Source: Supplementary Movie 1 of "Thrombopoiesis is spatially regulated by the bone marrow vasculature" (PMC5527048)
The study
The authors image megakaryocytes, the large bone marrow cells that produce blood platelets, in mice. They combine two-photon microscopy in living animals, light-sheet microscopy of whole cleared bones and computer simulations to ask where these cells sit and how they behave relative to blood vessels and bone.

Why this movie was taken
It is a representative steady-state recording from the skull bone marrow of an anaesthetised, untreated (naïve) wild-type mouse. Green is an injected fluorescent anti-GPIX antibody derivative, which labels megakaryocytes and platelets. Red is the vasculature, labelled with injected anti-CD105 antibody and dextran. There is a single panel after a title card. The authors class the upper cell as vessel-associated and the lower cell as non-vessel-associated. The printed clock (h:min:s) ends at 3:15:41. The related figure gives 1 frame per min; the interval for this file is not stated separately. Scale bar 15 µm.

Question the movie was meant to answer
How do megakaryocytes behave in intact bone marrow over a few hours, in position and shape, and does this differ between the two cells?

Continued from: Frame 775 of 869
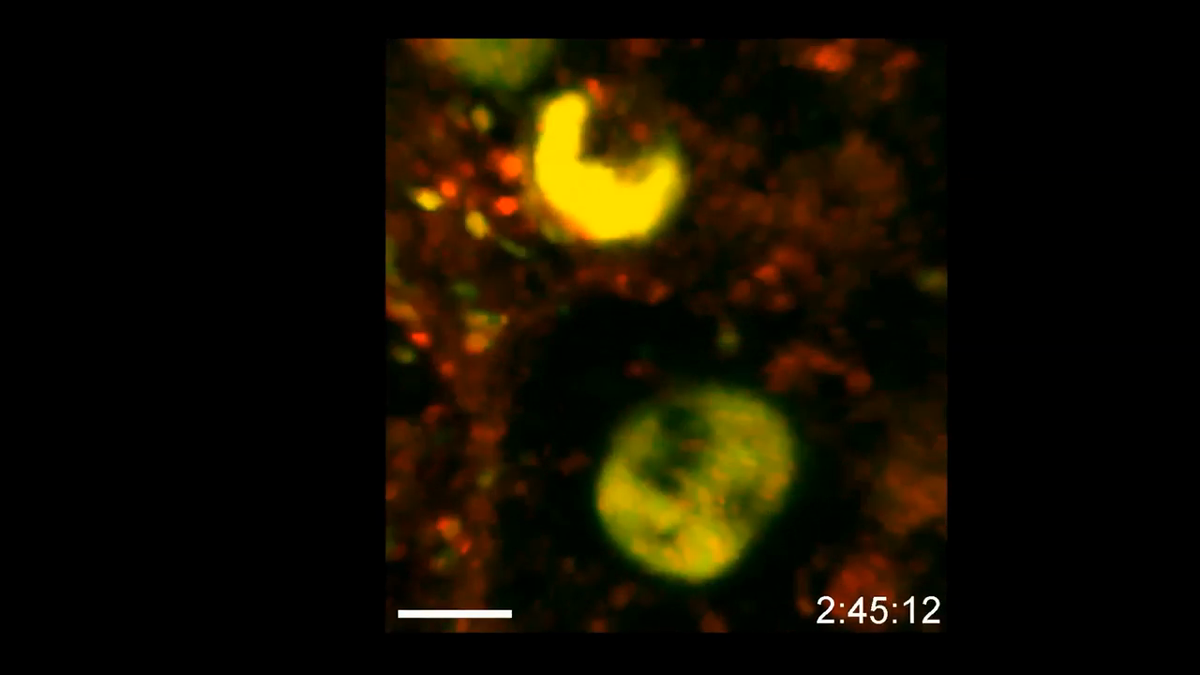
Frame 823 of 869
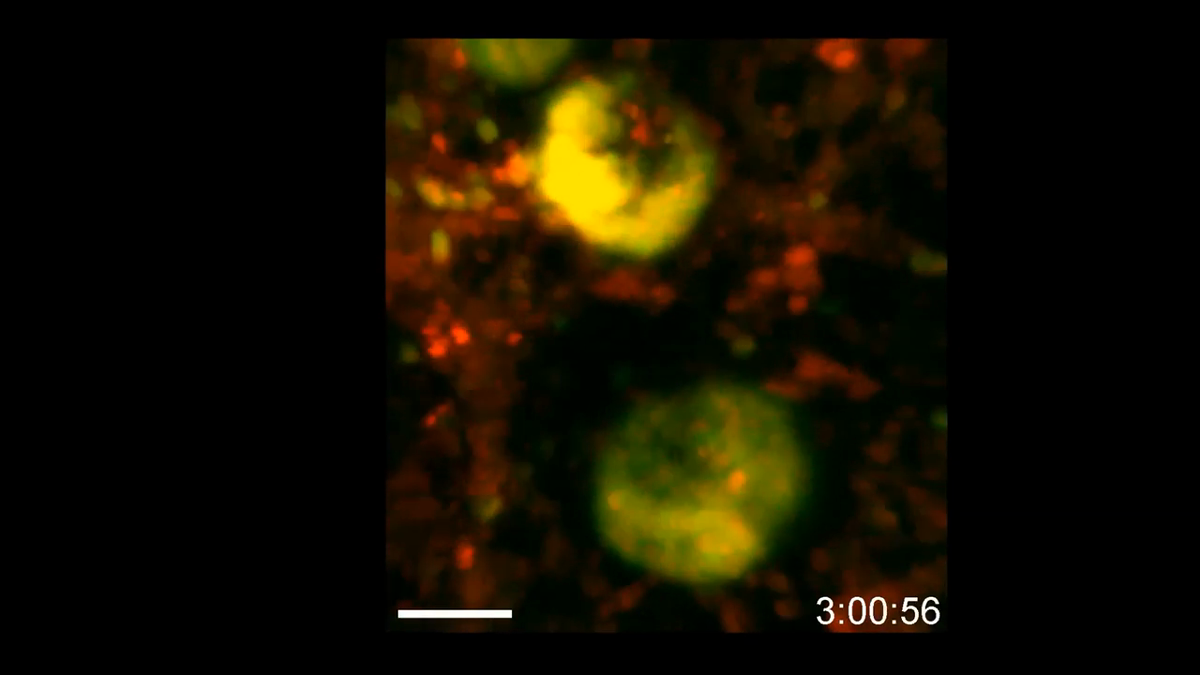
Both megakaryocytes are still in their original niches after three hours, and neither extends a visible process. The upper cell's GPIX-rich horseshoe regains a paler, thinner side between 2:45 and 2:50, restoring a width of about 23 µm, and then holds. This is another reversal of its narrow profile, as a focal shift would give. Its thick side still faces the sinusoid, so the membrane-rich region outlasts that change. Vascular-labelled spots keep appearing within its dark region, so that region may not be only nucleus; an overlying or enclosed cell could contribute.

A vascular-labelled body 3–4 µm wide stays against the upper cell's sinusoidal flank from 2:47 on, probably endothelium or a macrophage storing label.

The sinusoid alternates between quiet spells and bursts of strands. At 2:51:06 at least three parallel GPIX-positive strands, up to 12 µm long, lie along the vessel and are gone by 2:53:04. A proplatelet-like strand about 17 µm long appears at 2:57:59, separate from the upper cell; a minute later a similar one, about 12 µm long, lies roughly 8 µm nearer the branch, so one fragment may be travelling and bending or tilting out of the plane. By 3:00:56 only short bodies remain nearby; fragmentation or new arrivals could explain them.

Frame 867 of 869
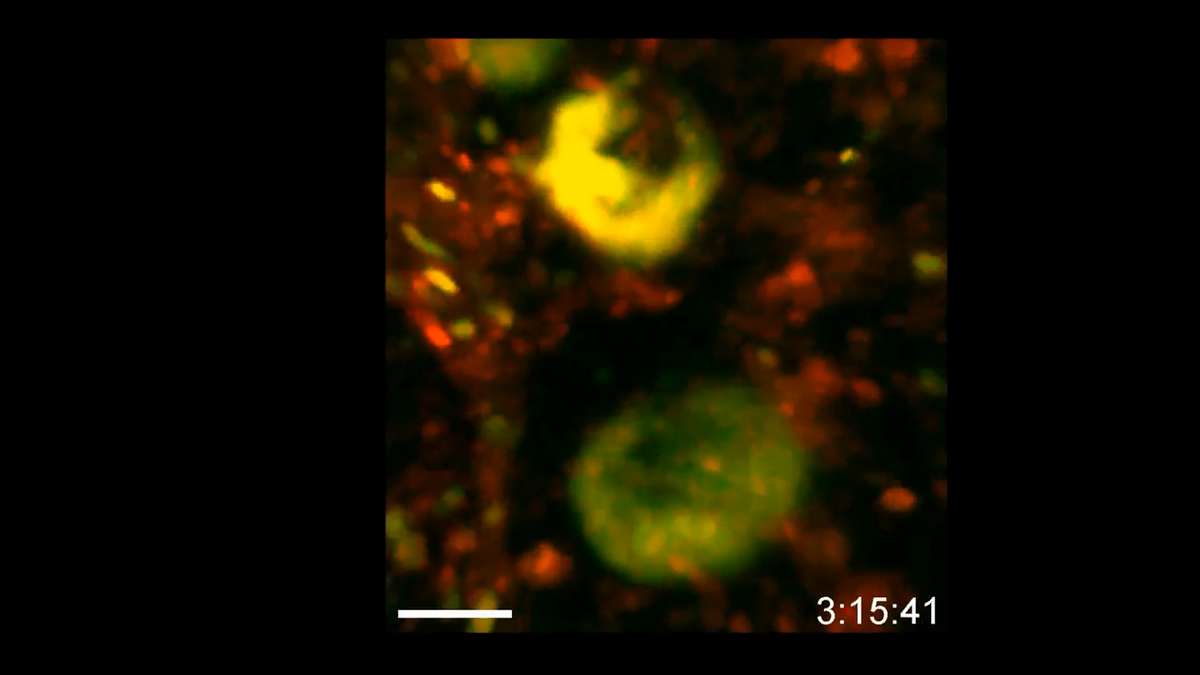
Both megakaryocytes finish the recording in their original niches, about 3 h 15 min on, without a lasting protrusion. The upper cell narrows to about 20 µm at 3:10:46 and is back near 23 µm three minutes later, the familiar focal pattern; its GPIX-rich side still faces the sinusoid. Compared with the start, the upper cell lies within about 2–3 µm of its first position, while the lower cell's profile has come about 5 µm toward the sinusoid branch. That is far too little to carry it to the vessel, and slow tissue movement or a changing plane could account for it, so the two cells' behaviour fits maturation in place.

Other cells do move. A rounded, vascular-labelled body about 5 µm wide touches the lower cell at 3:07:49, keeps its shape from image to image and lies roughly 7 µm from that spot by 3:15:41, while the megakaryocyte's outline spreads slightly toward it. It is probably a leukocyte or macrophage carrying label; its absence at 3:06:50 leaves exit from the megakaryocyte unproven.

In the sinusoid, a GPIX-positive strand about 18 µm long at 3:07:49 is gone a minute later. The short bodies of 3:15:41 lie along a similar direction, so flow probably aligns them. No strand is seen leaving the upper cell.

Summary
Megakaryocytes shed platelets into marrow sinusoids; in unstressed mice, vessel-associated ones mostly do this through protrusions wider than 3 µm, while most free fragments look like proplatelets (PMC6211653). Here two large GPIX-labelled cells, about 24 and 30 µm across, stay in the same marrow spaces from 0:00 to 3:15:41, and neither is seen to extend a sustained protrusion. The upper cell keeps its sinusoid contact throughout. Its repeated narrowing (0:14:45, 0:55:04, 3:10:46) reverses within minutes, so focal drift explains it better than contraction.

The blood side turns over much faster. Most GPIX-positive platelets or fragments come and go within minutes, but one cluster persists for about 40 min and creeps some 8 µm along the vessel (0:28–1:10), probably as adherent platelets. Proplatelet-like strands 10–19 µm long pass at, for example, 0:11:48, 1:38:20–1:40:18 and 2:57:59, none visibly joined to the upper cell.

Over the whole recording the lower cell's profile moves about 5 µm toward the sinusoid branch, while the upper cell moves only 2–3 µm.

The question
The movie answers partly. Both cells are largely sessile, with roughly constant outlines and no clear platelet release (0:19:40, 1:15:43, 2:05:52, 3:15:41). This fits maturation in place better than rapid migration to vessels, and in other work a laminin and collagen IV cage anchors megakaryocytes to the sinusoid (PMC12507435). In the study's recording of a platelet-depleted mouse, a long megakaryocyte protrusion is obvious within about half an hour, so one of that size in this plane should not have been missed.

The two cells may still differ in position. The lower cell's gap to the branch narrows from about 21 to 15 µm, roughly 2 µm/h. Slow migration could do this, but so could tissue displacement or a changing plane through a tilted cell: a third GPIX-positive cell at the field edge shifts by up to 6 µm and partly returns. With one cell per class, one optical plane and three hours, the movie cannot settle slow movement, rare release or a real niche difference.

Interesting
1. Travelling strands. One curved strand moved about 4 µm between 1:38:20 and 1:40:18 with its shape intact, and another perhaps 8 µm between 2:57:59 and 2:58:58. Both are probably proplatelet-like fragments from megakaryocytes outside the view. I am moderately confident for the first, less so for the second and for those seen once. Faster volumetric imaging along the vessel, with a microtubule marker, could test this.

2. A GPIX-rich pole. The upper cell's densest GPIX region stays mostly on its sinusoidal side, perhaps membrane reserve polarised for release. Confidence is low: the lower cell's GPIX is denser on a similar side until about 2:43, so antibody access or optics could bias both. A genetic membrane reporter in many cells, scored by angle to the vessel, would help.

3. Motile cells around sessile megakaryocytes. A dim cell makes two jumps of 14–17 µm around the upper megakaryocyte (0:15:44–0:17:42, 0:29:30–0:30:29), probably a leukocyte. Granular vascular-labelled bodies cross the gap beside the lower one (1:15–1:36, 1:45–1:56, 2:24–2:30), probably phagocytes; I am moderately confident that these are cells. Others touch or overlap the lower cell (1:20:38, 2:29:28, 3:07:49), where emperipolesis, leukocytes passing through a megakaryocyte, is possible with low confidence. Macrophage and neutrophil reporters with three-dimensional stacks would identify them and separate inside from overlying.

